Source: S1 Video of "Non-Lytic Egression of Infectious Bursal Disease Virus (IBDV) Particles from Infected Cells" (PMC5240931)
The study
The authors compare two IBDV viruses in QM7 quail muscle myoblasts, a wild type and a mutant that does not express the non-structural protein VP5, and ask what VP5 does during the virus replication cycle, including whether it affects death of the host cells.

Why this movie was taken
It is the mock-infected control (no virus) for the real-time cell death assay; separate movies show the infected cultures. A preconfluent monolayer was mock-infected, washed and kept in fresh medium with IncuCyte Cytotox Green, a dye that cannot enter cells with an intact plasma membrane; when the membrane is damaged it enters and binds DNA, so green marks damaged cells. Grey is the transmitted-light image of all cells. Single panel, one fixed field, 10x objective, IncuCyte ZOOM system, one image every 30 min from 0 to 48 h after mock infection; clock printed at lower right (day, h:min). No scale bar.

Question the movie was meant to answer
Without virus, how many cells become green over two days, and when?

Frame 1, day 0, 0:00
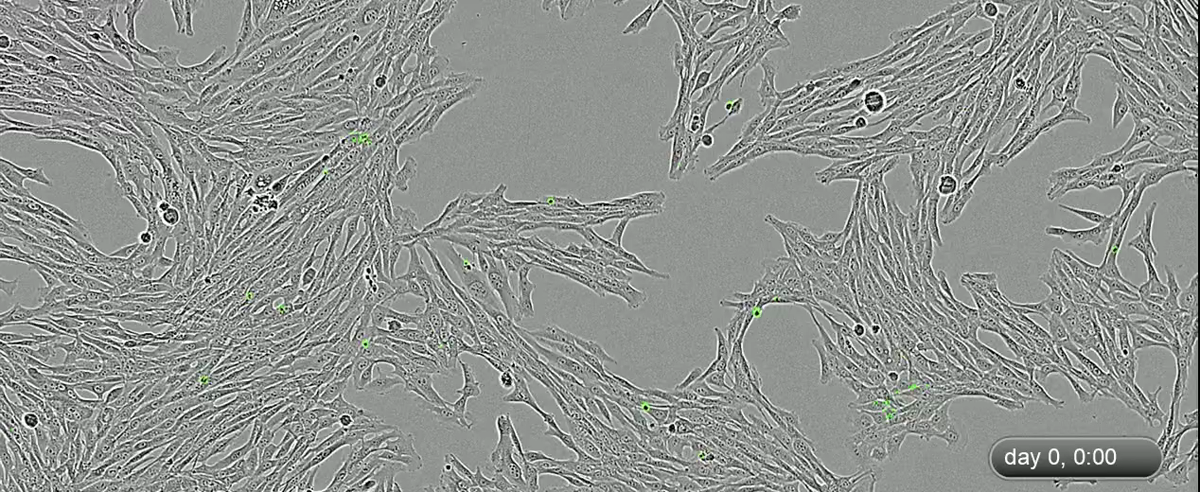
QM7 myoblasts, a quail muscle line, are growing here as a preconfluent sheet without virus. Each cell is a flattened spindle anchored to the dish, and neighbours lie side by side in curving streams, as elongated myoblasts typically do when crowding aligns them. Cells bordering the bare gaps have free edges, some spread and some drawn into points, so they have room to migrate and divide into.

The assay rests on the plasma membrane: an intact one keeps Cytotox Green out, while a ruptured one lets it reach DNA. The infected cultures will test whether IBDV, with or without VP5, changes when cells cross that line; this culture gives the death that occurs anyway from handling, crowding and ageing medium.

At the start, nearly all cells exclude the dye and remain spread, with visible nuclei and nucleoli. Only about one to two dozen small dye-positive spots are scattered among many hundreds of cells, with a loose cluster in the lower part of the right-hand sheet. These are probably cells or remnants damaged during plating and washing, since no infection preceded them. The few rounded, mostly dye-negative cells could be entering mitosis or detaching with membranes still intact; one frame cannot separate these.

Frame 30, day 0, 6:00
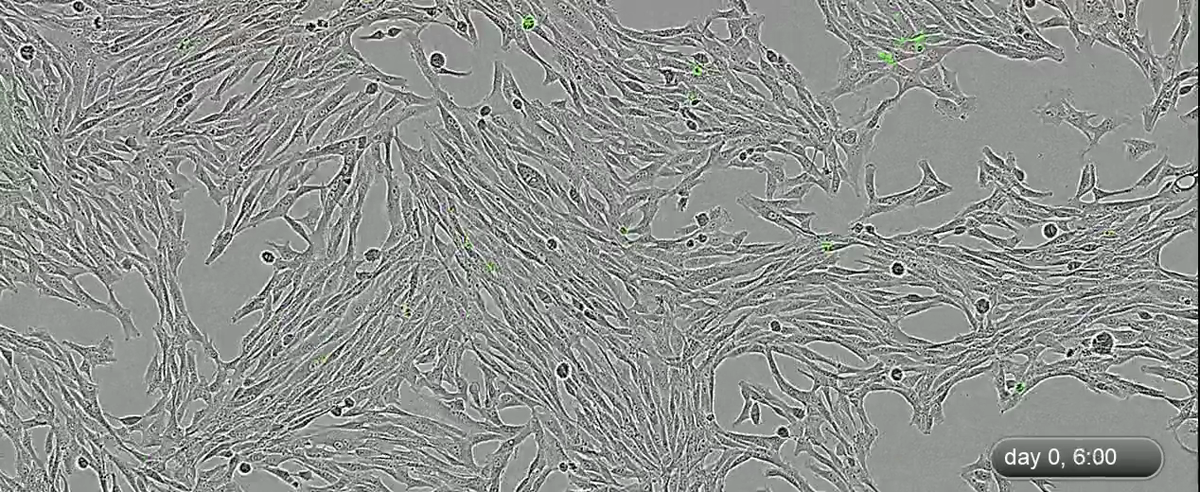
The culture is mainly growing, with cell death staying rare and sporadic. The field moved a long way between 0:30 and 2:00, leaving only about the lower quarter of the starting view, so most cells here are not those seen at 0:00. Within the new view, rounded cells roughly double between 2:00 and 6:00, and most exclude Cytotox Green. In the right-hand stream, one rounded dye-negative cell at 2:00 gave way by 2:30 to a tight pair of small cells, and similar pairs appeared nearby by 3:30. This is what division looks like when a spread cell rounds up for mitosis, so at least some of the rounded cells are probably mitotic.

Death looks different. At the lower free edge of that stream, a compact, dark cell still excluded dye at 4:30 but was dye-positive by 5:00, so it contracted before its membrane failed. This order would fit apoptosis ending in secondary membrane rupture, but the dye alone cannot establish that.

The original dye-positive cluster persists, now near the top. Dye-positive spots remain roughly a dozen or so, with no wave of membrane damage.

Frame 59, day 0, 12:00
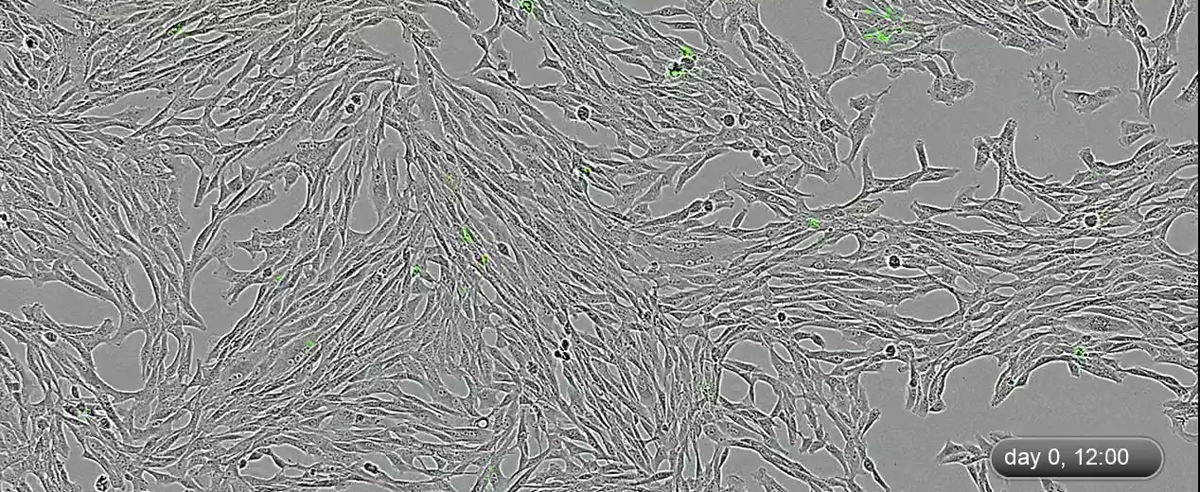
The myoblasts are still multiplying and closing the gaps. In the right-hand stream, a rounded, dye-negative cell at 9:00 became a tight pair by 9:30, and no rounded pair remained there by 11:00, probably because the daughters had respread. Cells now span much of the upper-central gap, through division, migration or both.

Rounding does not always lead to death or obvious division. One unusually large rounded cell near the lower edge of this stream began flattening around 9:00, and by 12:00 was a broad spindle with no visible cleavage. It may be a polyploid cell that left mitosis without dividing, or simply one that reattached.

Beside it, a small dark body excluded dye at 6:00 but was positive by 7:00, again shrinking before its membrane failed. The remnant stays compact, while the earlier positive one at the free edge fades, perhaps as its DNA degrades or disperses. A few rounded cells in the upper-central sheet also became strongly positive by 11:00, but the neighbouring cells stay intact, so death remains local.

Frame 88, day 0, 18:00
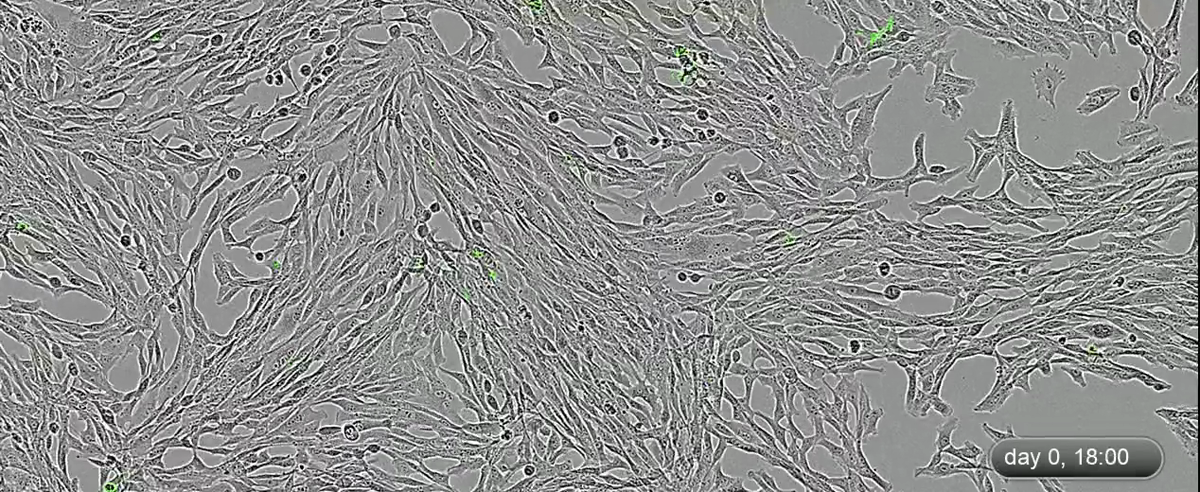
The myoblasts are dividing more visibly as the sheet thickens, while membrane failure stays at background level. Rounded, dye-negative cells have multiplied, especially in the upper-left and upper-central sheet. Beside the upper-central gap, one large rounded cell at 17:00 appears to have become a touching pair by 18:00. Another tight pair now sits where the central streams meet, with no obvious rounded cell there at 17:00, so rounding and cleavage probably took less than an hour.

That speed makes other cells stand out. One beside the upper-central gap and another in the right-hand stream seem to have stayed round and dye-negative throughout these six hours. They may be stalled in mitosis, or loosely attached yet alive; rounding alone is therefore a poor count of division or death.

Cells have narrowed the left-hand gap, but wide spaces remain on the right. Dye-positive spots still number about a dozen: a few new ones appear at the left, while the old upper-right cluster shrinks, perhaps as remnants disperse.

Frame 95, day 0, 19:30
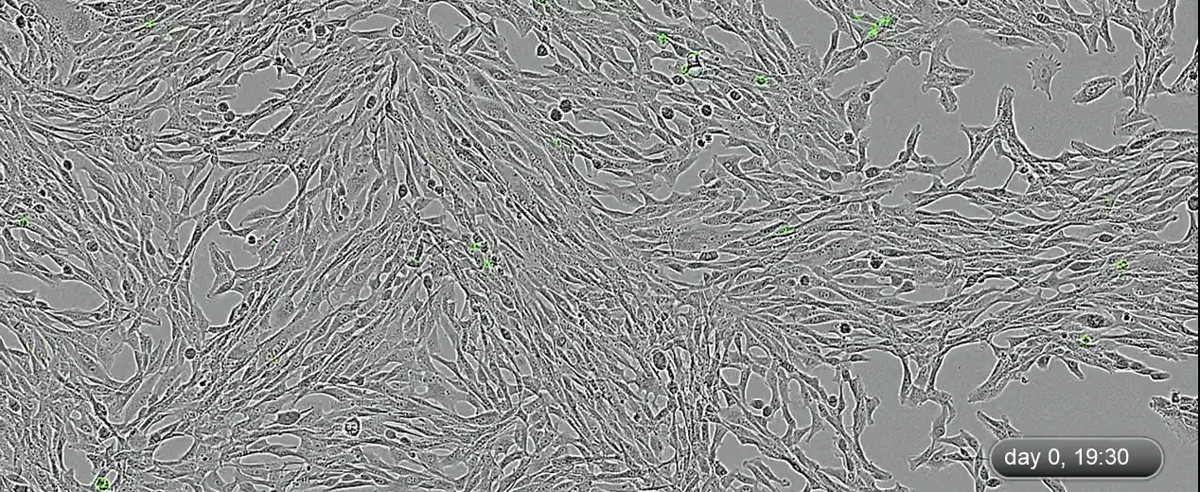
Division and death are both running in the right-hand stream, side by side and at different tempos. One myoblast was fully rounded and dye-negative at 18:30, had become a tight pair by 19:00, and no longer showed as a rounded pair by 19:30. This fits cleavage followed by quick respreading, as the daughters probably rebuild adhesions to the dish.

Nearby, a compact dark body excluded Cytotox Green at 18:00 and 18:30, then was strongly positive at 19:00 and remained so. This repeats the earlier order: the cell contracts while its membrane holds, then becomes permeable within one imaging interval. Apoptosis with secondary rupture remains the likely route, though unproven.

What is probably the same unusually large cell stays a broad, dye-negative spindle next to an old positive remnant, so its earlier rounding was not a prelude to death. One more positive spot appeared in the upper-central sheet at 18:30 and persisted, while some older remnants there faded, so damage stays sporadic.

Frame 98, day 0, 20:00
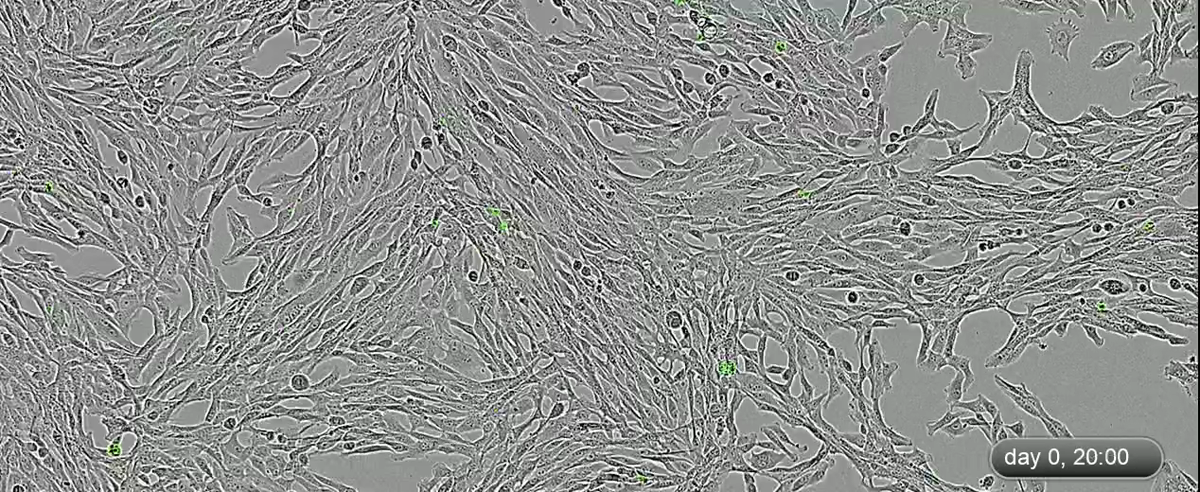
Several myoblasts appear to be dividing at once, while membrane failure adds little. In the lower left-central sheet, a dark oval cell contracts into a sphere and still excludes Cytotox Green, fitting entry into mitosis. New tight, dye-negative pairs lie in the right-hand and central streams where no rounded cell stood out at 19:30. They are probably daughters, though a shift in the field, perhaps with a change of focus, weakens one-to-one matching.

One strongly dye-positive cell appears where the central streams meet. Unlike earlier examples, no compact dark body was obvious there half an hour before, so this cell either contracted and ruptured within one interval or drifted in already dead.

Beside the upper-central gap, one of two rounded neighbours becomes irregular and clumped yet remains dye-negative, perhaps an early dying cell with an intact membrane. The upper-right remnants left the field and another spot came in at the lower edge, so neither changes the death estimate.

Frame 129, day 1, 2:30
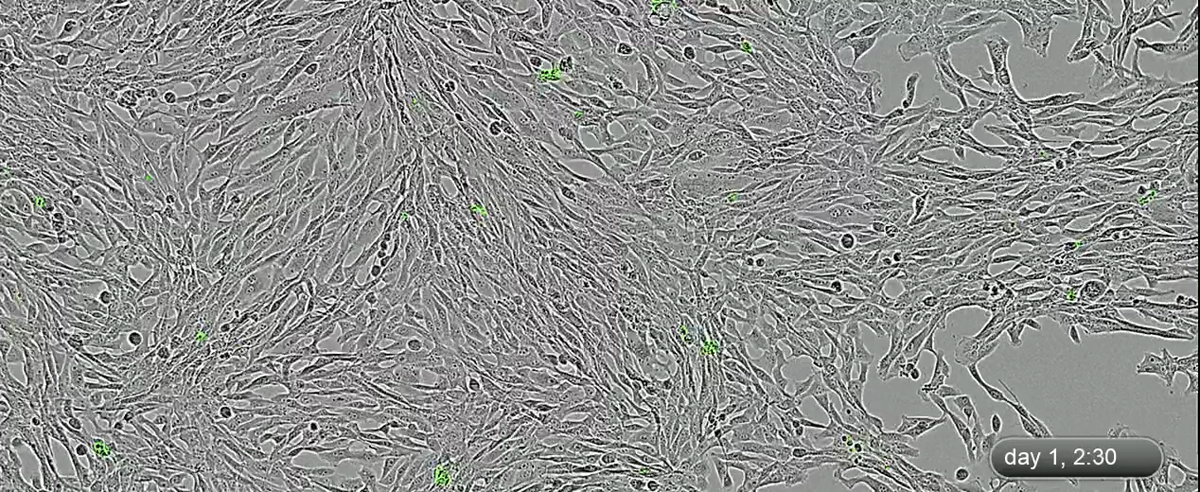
The myoblasts are approaching confluence over most of the field while death stays slow and local. Cells have nearly closed the left-hand and upper-central spaces; wide gaps persist only at the right. Division contributes: one cell in the upper-central gap was round at 23:00, a tight pair lay there by 0:30, and neither rounded form remained by 1:30, probably because the daughters respread into the space.

The clumped cell beside that gap did die, supporting the earlier suspicion. It grew more fragmented yet excluded Cytotox Green through 1:30, then was strongly positive by 2:30. Its membrane therefore held for about six hours after visible breakdown began, fitting apoptosis with late secondary rupture. Its rounded neighbour remains dye-negative.

Another cell near the lower edge became strongly positive by 22:00. Positive spots now number roughly twenty, a modest rise, partly from persistent remnants, within a denser culture. The unusually large cell has rounded again, still dye-negative, perhaps re-entering mitosis.

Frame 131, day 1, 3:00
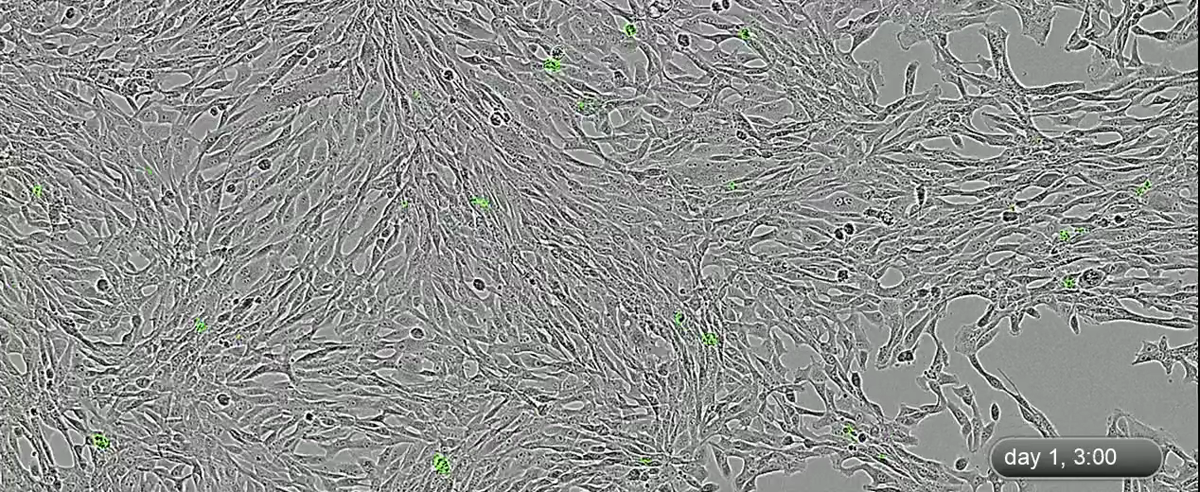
The right-hand stream again loses one cell while its neighbours keep dividing. A compact dark body beside an older positive remnant still excluded Cytotox Green at 2:30 but is strongly positive at 3:00. This again puts shrinkage before membrane failure, as expected for apoptosis with secondary rupture. In the upper-central sheet, a rounded cell that excluded dye at 2:30 also seems to have turned positive; if it is the same cell, roundness there came before death.

Division continues alongside. Near the left of the right-hand stream, a large rounded cell has become a touching, dye-negative pair. Farther right, two small dye-negative cells have moved apart, probably daughters separating, and another cell has newly rounded into a dark oval.

The unusually large cell stays round and dye-negative, but its interior is coarser. That could be chromatin condensing for mitosis or early breakdown; only its next steps can tell. Deaths remain isolated, with no spread to adjoining cells.

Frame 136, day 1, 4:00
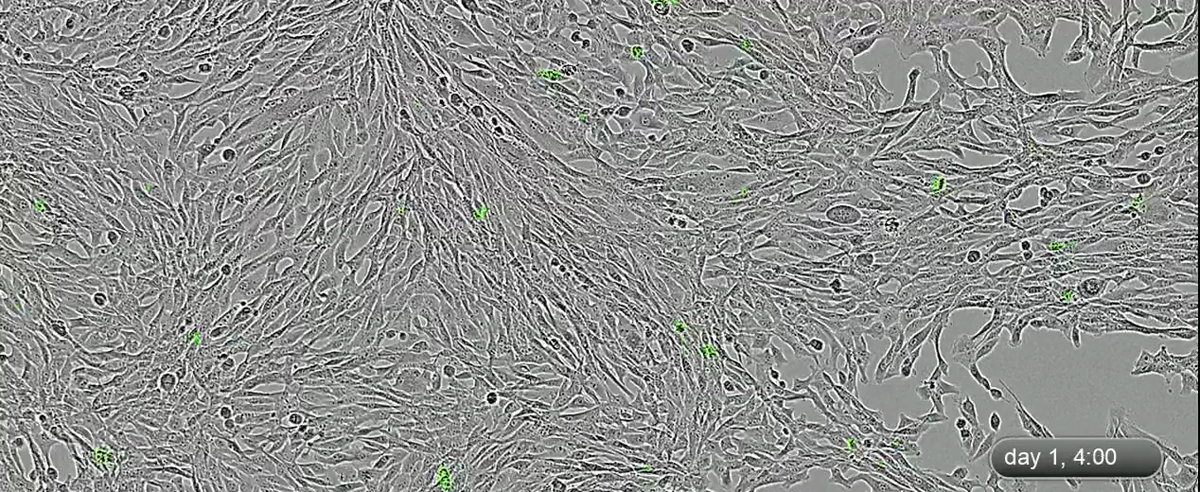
Mitosis is outpacing death in this hour, and the right-hand stream shows its tempo. The dark oval myoblast noted at 3:00 was a full sphere by 3:30 and a tight, dye-negative cluster by 4:00. This supports rounding followed by cleavage, although the cluster's lobed outline could also reflect surface blebbing or an uneven division. The touching pair to its left is no longer rounded by 4:00, probably because the daughters reattached. Two more pairs and other newly rounded cells have appeared in the stream. More rounded, dye-negative cells also line the nearly closed upper-central gap.

At the left of the stream, one compact dark cell excluded Cytotox Green at 3:00 but was strongly positive by 3:30 and stayed so, again contracting before its membrane failed. Its neighbours remain negative.

The unusually large cell is still round, coarse inside and dye-negative, without cleavage. Prolonged mitotic arrest is becoming more plausible, but early death remains possible. The spot at the upper edge probably drifted in, so it is not counted as a death.

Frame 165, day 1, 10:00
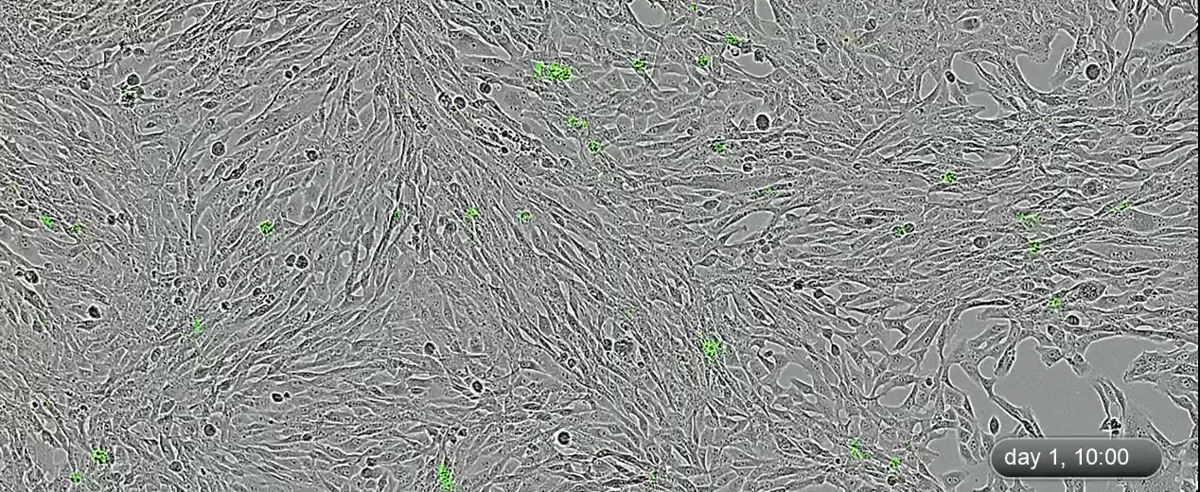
The myoblasts keep filling the sheet, but isolated deaths now accumulate somewhat faster: positive spots reach the high twenties, including persistent remnants. Cells at the free edges have narrowed both right-hand gaps.

In the central and upper-central sheet, three cells show membrane failure coming last. A clumped cell excluded Cytotox Green at 6:00 but was positive by 7:00; a rounded cell beside an old positive remnant probably followed between 7:00 and 8:00; and a compact dark body, negative at 8:00, was positive by 9:00. In the right-hand stream, another clumped cell became partly positive only at 5:30. A line of small dark bodies in the central stream has stayed dye-negative since 7:00. If these are apoptotic fragments, the dye lags behind the true number of dying cells.

Beside that clumped cell, a large oval cell rounded by 4:30, stayed spherical for two hours and was lobed at 7:00. By 8:00 only one smaller, dark, dye-negative round body remained prominent, and it shrank by 9:30. This could be a slow, unequal division in which one product reattached and the other reattached late or failed. The unusually large cell has lengthened again, coarse but dye-negative, without visible cleavage. This favours mitotic exit without division over early death, though neither is proven.

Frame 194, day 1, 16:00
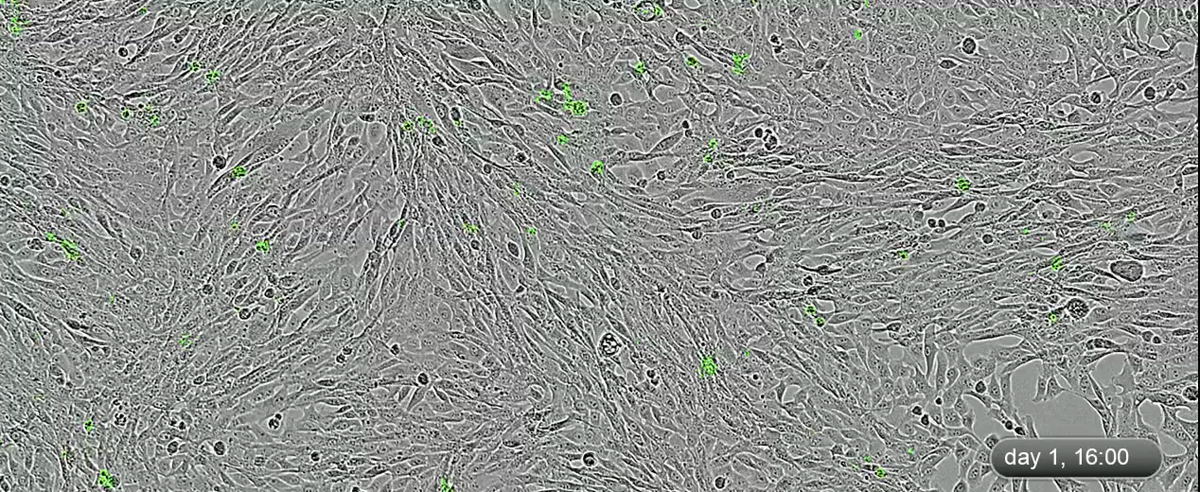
The myoblasts have closed the upper-right gap and narrowed the lower one, while scattered deaths keep accumulating: dye-positive spots now number roughly in the mid-thirties, persistent remnants included. Near the upper-right gap, a rounded cell at 14:00 was a tight, dye-negative pair by 15:00, so division probably still helps fill the space.

In the left-hand sheet, a clumped, distorted cell with little dye at 11:00 was strongly positive by 12:00. The rounded cell next to it stayed negative to 16:00, arguing against damage simply spreading by contact. A compact dark body in the right-hand stream turned positive around 13:00, and the upper end of the central line of dark bodies did so by 12:00. This supports those being dying cells or fragments whose membranes fail late.

The unusually large cell has rounded again, coarse and clumped yet dye-negative, so my reading of mitotic exit at 10:00 was too confident; failed mitosis or slow death both remain possible. Another large rounded cell in the central stream looks similarly clumped and still excludes the dye.

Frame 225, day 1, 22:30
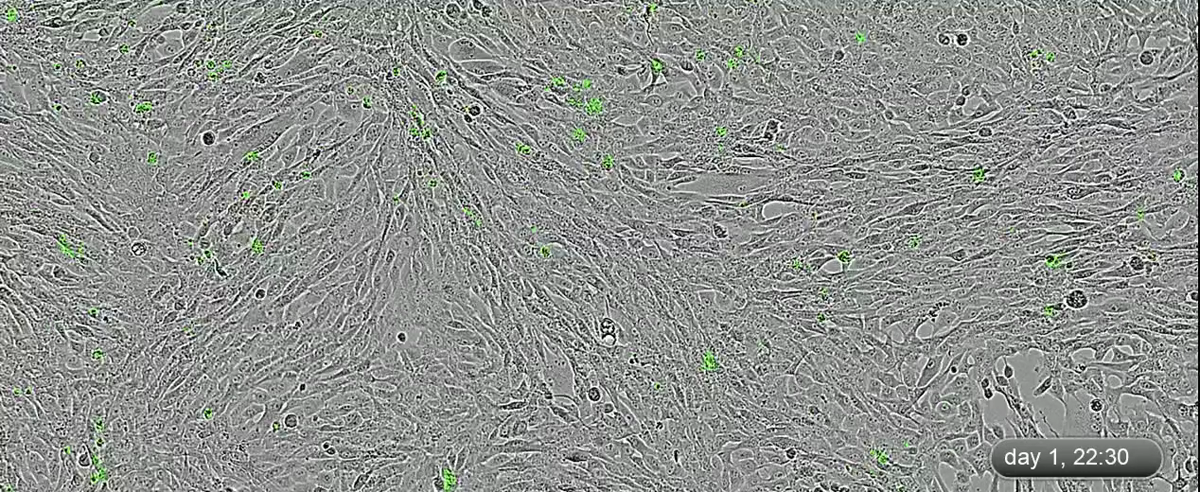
Death now rises more clearly as the sheet nears confluence: dye-positive spots reach roughly fifty, remnants included, with several additions at the left. Fewer myoblasts are rounded than at 16:00, so mitosis may be slowing through crowding or ageing medium. Near the upper right, a cell rounded since about 15:30 stays round and dye-negative at 22:30, far longer than the divisions seen earlier, so it may be stalled. A separate, initially spread neighbour beside it showed a dark bar across its middle at 21:30 and 22:00, like a metaphase plate, and was rounded against it by 22:30, so some cells still appear to enter mitosis.

In the right-hand stream, a second large oval cell became a sphere by 17:00, an indented mass by 19:00 and separate dark lobes by 20:00, then shrank to compact debris. This looks like apoptotic fragmentation, perhaps after failed mitosis. Only a small spot beside it became positive, at 20:30, and it was still faintly visible at 22:30, so the dye nearly missed this death.

At the far edge of that stream, a clumped cell excluded dye through 22:00 but was strongly positive by 22:30. The unusually large cell stays round, coarse and dye-negative, as does the clumped central one: prolonged arrest or slow death both remain possible.

